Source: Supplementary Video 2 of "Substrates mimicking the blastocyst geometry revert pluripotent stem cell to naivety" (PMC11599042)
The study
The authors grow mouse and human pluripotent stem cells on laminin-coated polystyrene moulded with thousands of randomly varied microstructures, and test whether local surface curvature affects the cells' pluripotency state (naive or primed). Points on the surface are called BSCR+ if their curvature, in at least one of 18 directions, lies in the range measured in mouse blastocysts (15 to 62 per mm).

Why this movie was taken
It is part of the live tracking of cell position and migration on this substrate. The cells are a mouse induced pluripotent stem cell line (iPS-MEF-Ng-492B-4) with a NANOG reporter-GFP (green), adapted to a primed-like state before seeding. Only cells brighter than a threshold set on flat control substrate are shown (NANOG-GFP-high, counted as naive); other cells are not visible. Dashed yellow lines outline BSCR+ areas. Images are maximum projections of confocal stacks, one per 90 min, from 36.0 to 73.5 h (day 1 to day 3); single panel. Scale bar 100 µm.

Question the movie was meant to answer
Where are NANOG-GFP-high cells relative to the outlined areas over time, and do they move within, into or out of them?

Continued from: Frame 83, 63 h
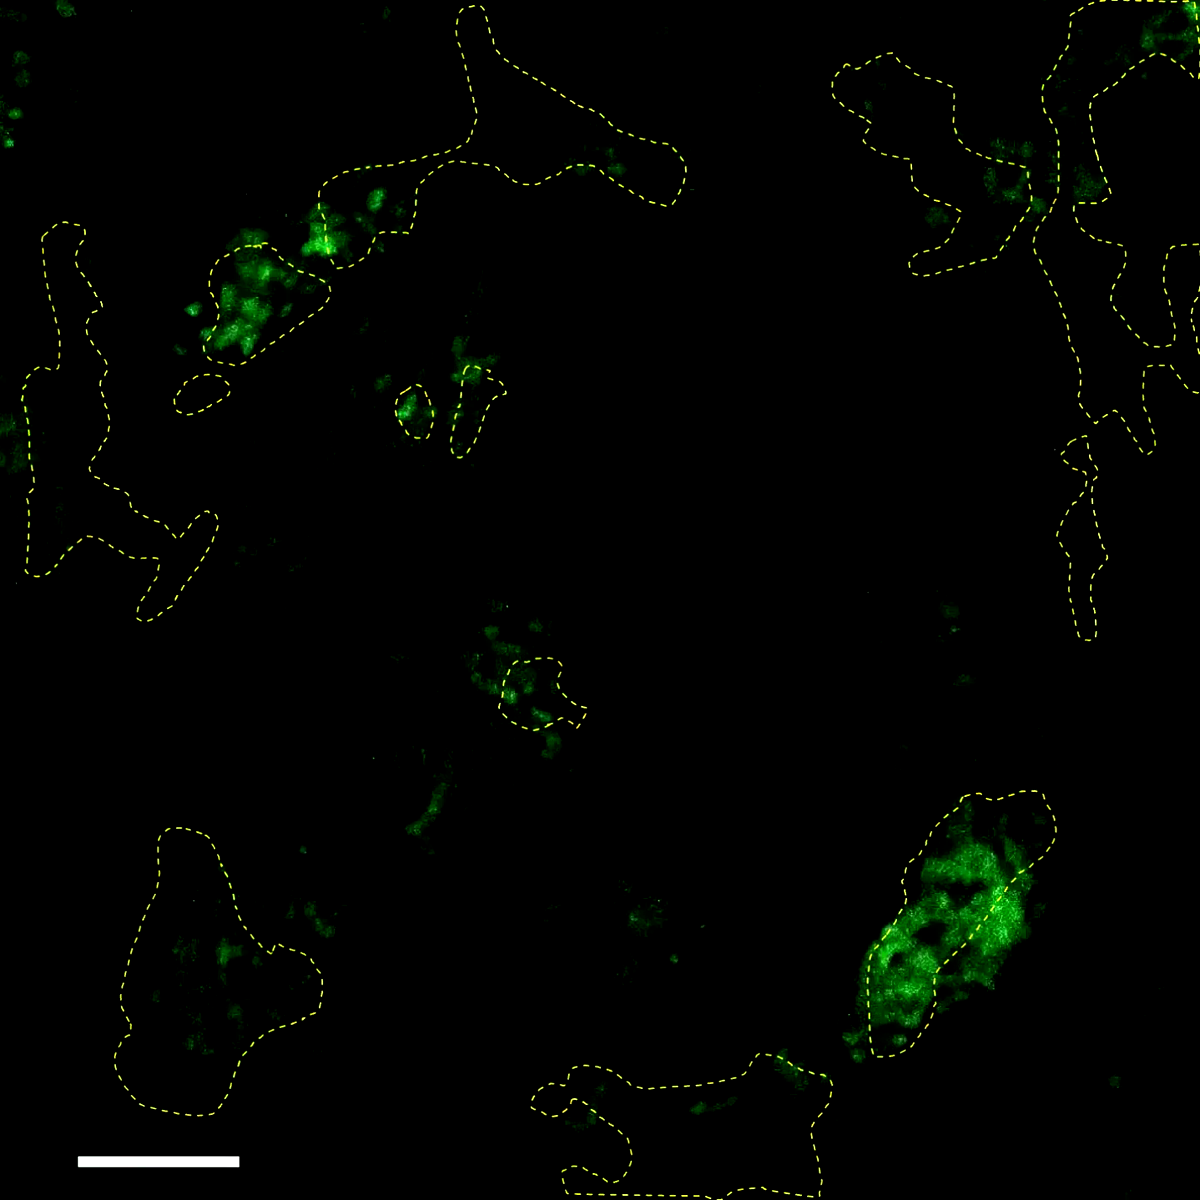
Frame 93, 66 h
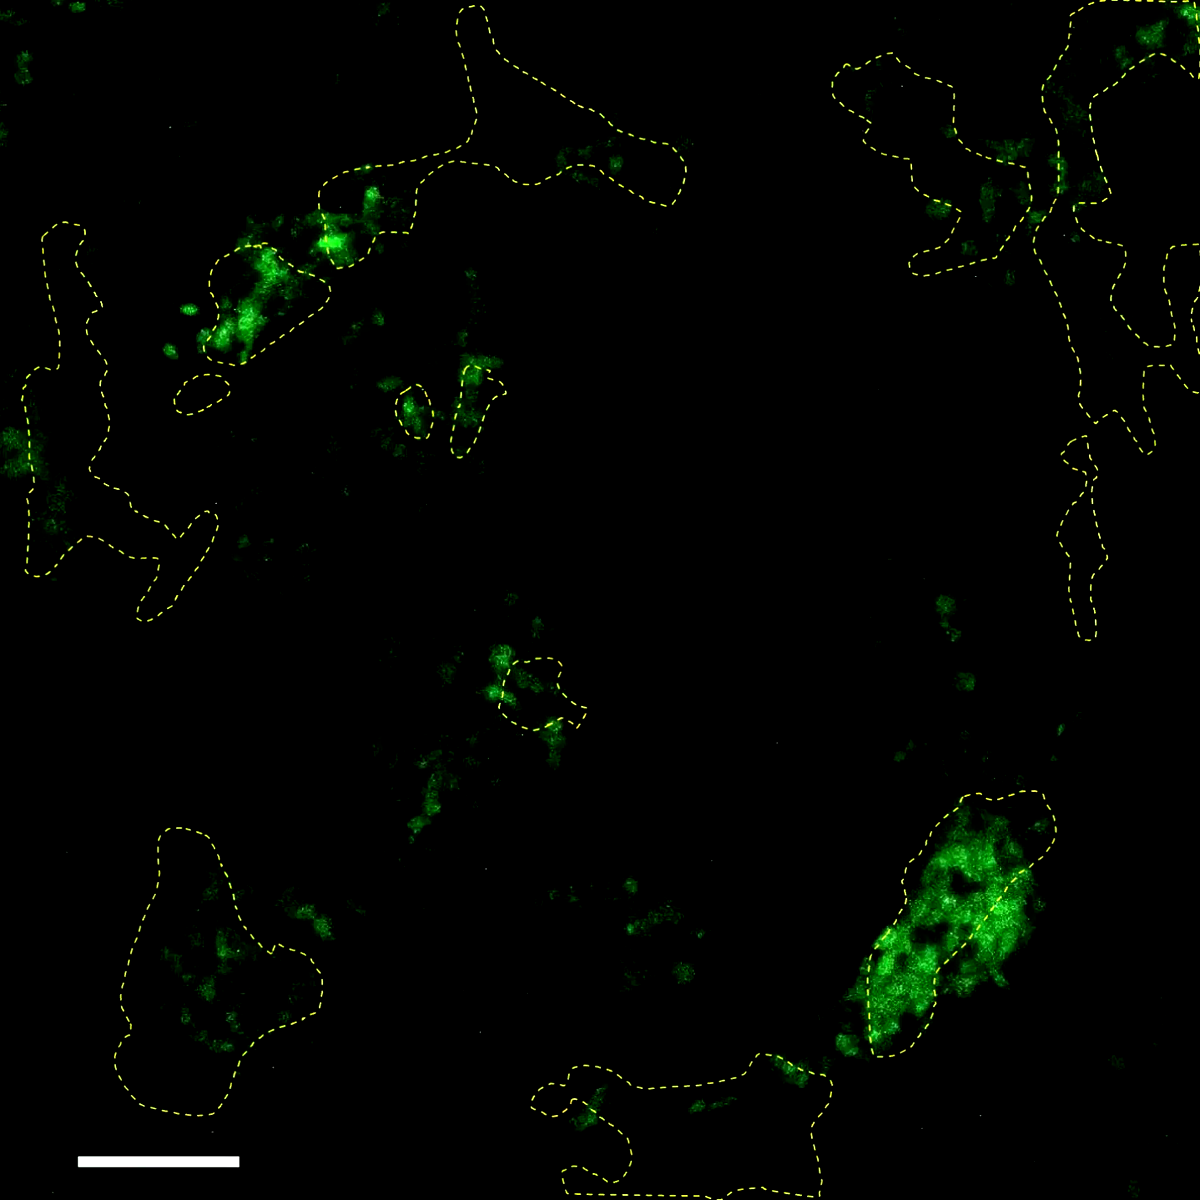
NANOG-high cells now appear inside BSCR+ areas that were nearly empty. In the hook-shaped area, signal spreads from the occupied top to its middle, doubling the positive area by 66 h while the whole field gains only about a quarter, which strengthens the case for entry. A group beside the long, mostly empty area near the compact colony brightens by 64 h and crosses its border by 66 h, with fainter cells further inside. Here entry is less secure: the faint cells lie along much of the strip that held dim positive cells at 36–39 h, so resident cells rising back above threshold fit as well as migration. Dim cells also brighten outside the outlines, so part of this is probably a general signal rise.

Traffic is not one-way. The pocket's interior dims while bright cells gather just beyond its edges, and two separate cells sit outside the compact colony. That colony's scattered units join into a diagonal band, leaving one side dark, while the branched area's corner cluster grows and its centre shifts about 5 µm inward. The elongated colony keeps its overhang as its gaps shrink, so its positive cells now form a more continuous sheet.

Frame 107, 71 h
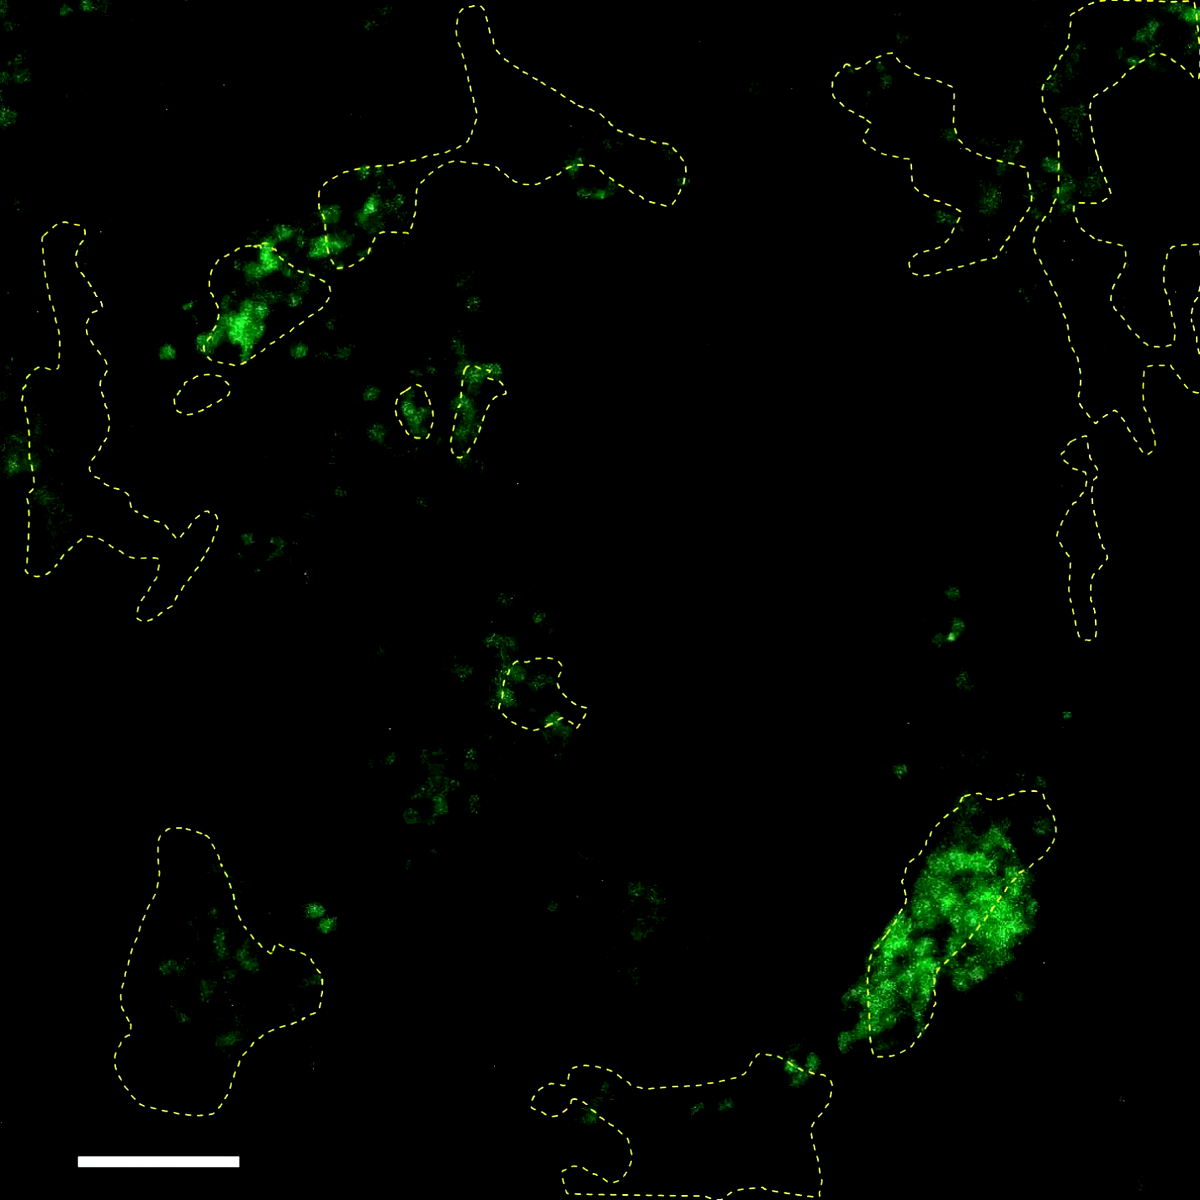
NANOG-high cells now occupy the hook-shaped area along its length. Its lower third fills by 67 h and positive cells cover about 70% of the area, then hold most of it to 71 h while signal across the field is steady, so local entry or upregulation fits better than a general rise.

The elongated colony's lower end is reorganising outward. The separate clump beyond its tip joins it by 67–69 h, making a lobe that points toward the neighbouring BSCR+ area, while signal thins somewhat inside the outlined tip. Local migration and re-adhesion could do this, although cells between clump and colony may also have risen above threshold. The upper gap fills by 69 h, but the lower one persists, with another small gap opening nearby.

The compact colony's diagonal band splits into a bright lower mass and a cluster across its upper border, where positive cells again nearly bridge to the branched area. That area's corner cluster dims and breaks into smaller units.

At the pocket, the bright outer cells dim as positive cells appear just inside the edge, suggesting re-entry over roughly one cell width. The suggested entry into the long area has not built up: both the outside group and the faint cells inside weaken, so transient reporter fluctuation now seems as plausible as sustained migration.

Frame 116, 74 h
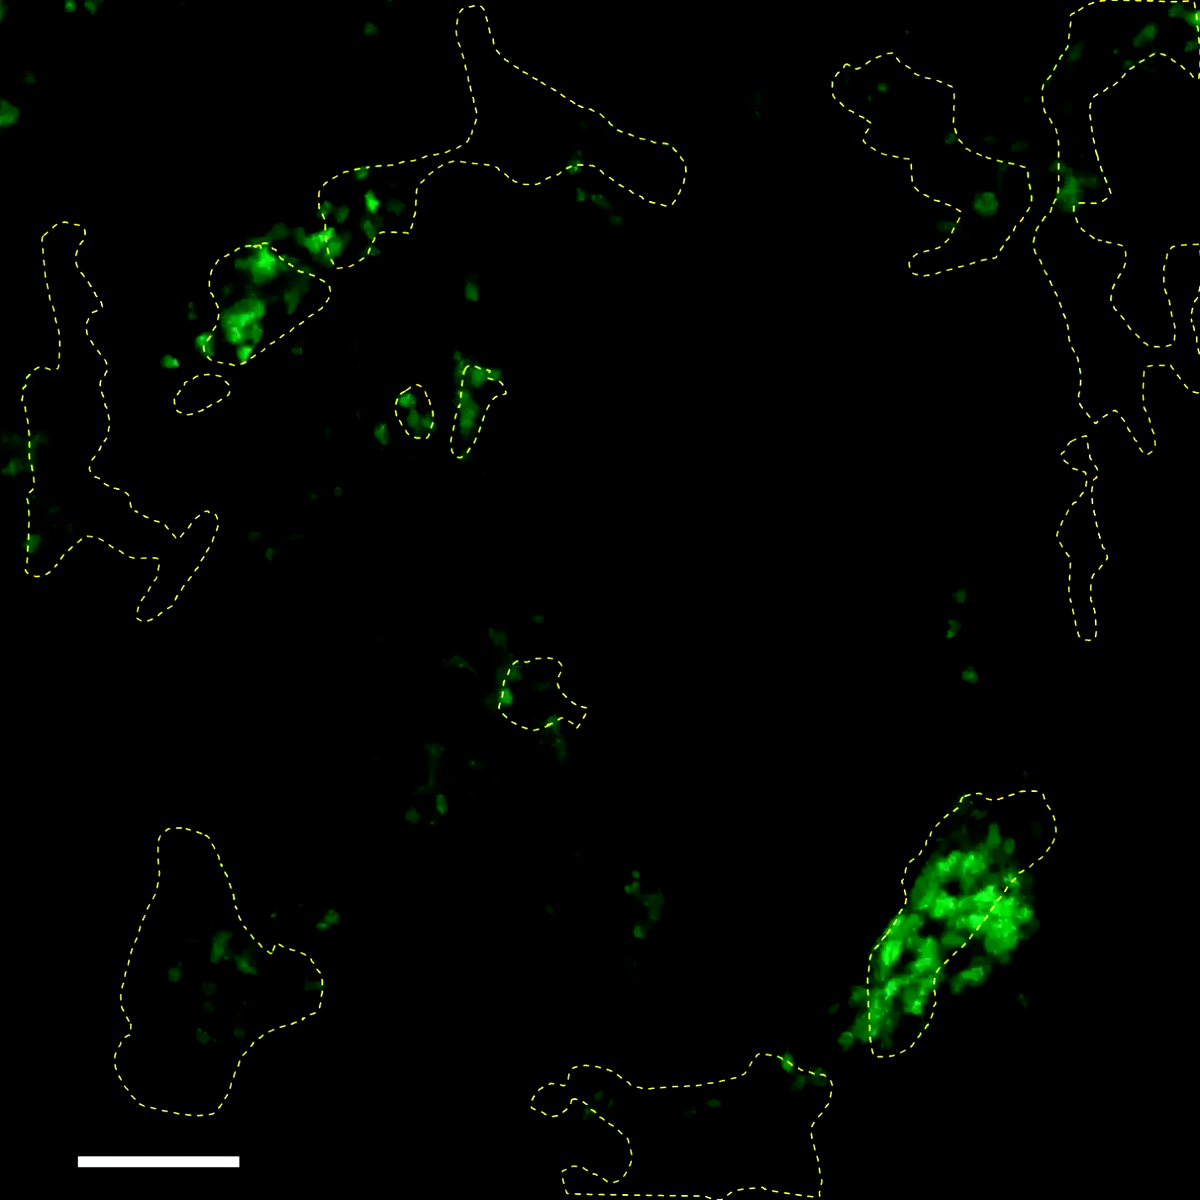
The main NANOG-high colonies keep their positions to the end of day 3, while local rearrangement continues. In the elongated colony, the lower gap narrows and the upper one reopens by 74 h, so its closure was temporary. Cells may be exchanging neighbours or crossing the threshold. The lobe at its tip persists but does not reach the cluster on the neighbouring area's border, so no transfer is shown. The smoother signal after 71 h makes small changes in gaps, and the loss of faint cells, less certain.

The hook-shaped area stays occupied from top to middle, with its lower part thinning. Its gain is steadier than the long area's, where the faint interior cells dim, the outside group reaches just over the border, and one bright cell appears inside the lower edge from 72 h. In the pocket, the interior fades and positive cells remain mainly at the edges, so the suggested re-entry is not sustained.

Overall, NANOG-high cells favour some BSCR+ areas, with exchange probably local, but the share of positive area inside outlines has slipped from about three-quarters at 36 h to just under two-thirds, partly because the elongated colony overhangs its area. Persistent overhangs and empty areas show that this curvature is neither strictly required nor sufficient.

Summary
NANOG supports naive pluripotency, so its GFP reporter marks naive-like cells in a population adapted toward a primed-like state. Curvature could favour such cells through adhesion, actomyosin tension or crowding, none of which is imaged here. At 36 h, NANOG-high cells were already concentrated in a few BSCR+ areas, above all the elongated and compact colonies. Both kept their positions to 74 h while their interiors changed. The elongated colony spread steadily over one long side until about 66 h, became net-like at 58 h and regained a more continuous sheet by 66 h. The compact colony spilled outward at 47 h, linked to the branched area by 52 h, and regrouped by 66 h after breaking into separate units. The hook-shaped area gained positive cells from 54 h, was about 70% covered by 67 h and kept most of them, whereas the small pocket went from over half covered to about a quarter, mainly at its edges. Movement, division, death and crossing of the display threshold could all contribute.

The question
The movie answers it partly. Outlines cover about one-sixth of the field but hold about 74% of the NANOG-high area at 36 h and 62–65% from 66 h, although positive cells persist outside and several areas stay nearly empty. Rearrangement within areas is well supported by the changing gaps and clusters at 47, 58 and 66 h. The best case for entry is the hook-shaped area: cells straddle its top edge from 54 h, a strand from the oval area reaches it at 57–58 h, and its interior more than doubles between 63 and 67 h while the field rises by about a quarter. Outward spread is clearest along the elongated colony, where positive area beyond one side grows about fourfold from 36 to 66 h, and at the compact colony at 47 h; one cell-sized unit moves from the elongated outline to about 14 µm outside it between 50 and 61 h. Apparent entry into the long area is weaker, because dim cells were positive along the same strip at 36–39 h. With 90-min intervals and NANOG-low cells hidden, most crossings cannot be separated from reporter changes, nor directional preference measured.

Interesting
1. The elongated colony's overhang is present at 36 h, grows to 66 h and becomes as bright as the cells inside, while the upper end of its BSCR+ area stays sparse. Colony contact may sustain NANOG beyond favourable curvature. The growth and persistence are clear, the cause uncertain. Blocking E-cadherin or ablating the interior cells would test this.

2. Gaps in the colonies open and close within hours, faster than loss of stable GFP alone would readily explain, and a group outside the outlines that faded by 41 h lights up again in the same place at 61 h. Cells may be exchanging places with NANOG-low neighbours, or sitting near threshold; mouse ES cells in other cultures do move between high and low NANOG states [PMC2700273]. Total positive area rises only about 15% from 36 to 74 h, although mouse ES cells in serum can divide every 11–14 h [PMC6541595], so many progeny may fall below threshold, be lost or stack in the projection. I am confident of the gaps, not the mechanism. A constitutive nuclear marker, a death dye and imaging every 5–10 min would separate these.

3. Small BSCR+ areas have opposite outcomes: the hook-shaped area fills while the small pocket loses most of its signal. Curvature sign, depth or local cell supply may matter besides the BSCR range. Confidence is low with one example of each. Replicated pockets differing in one feature, seeded at controlled density, would test it.

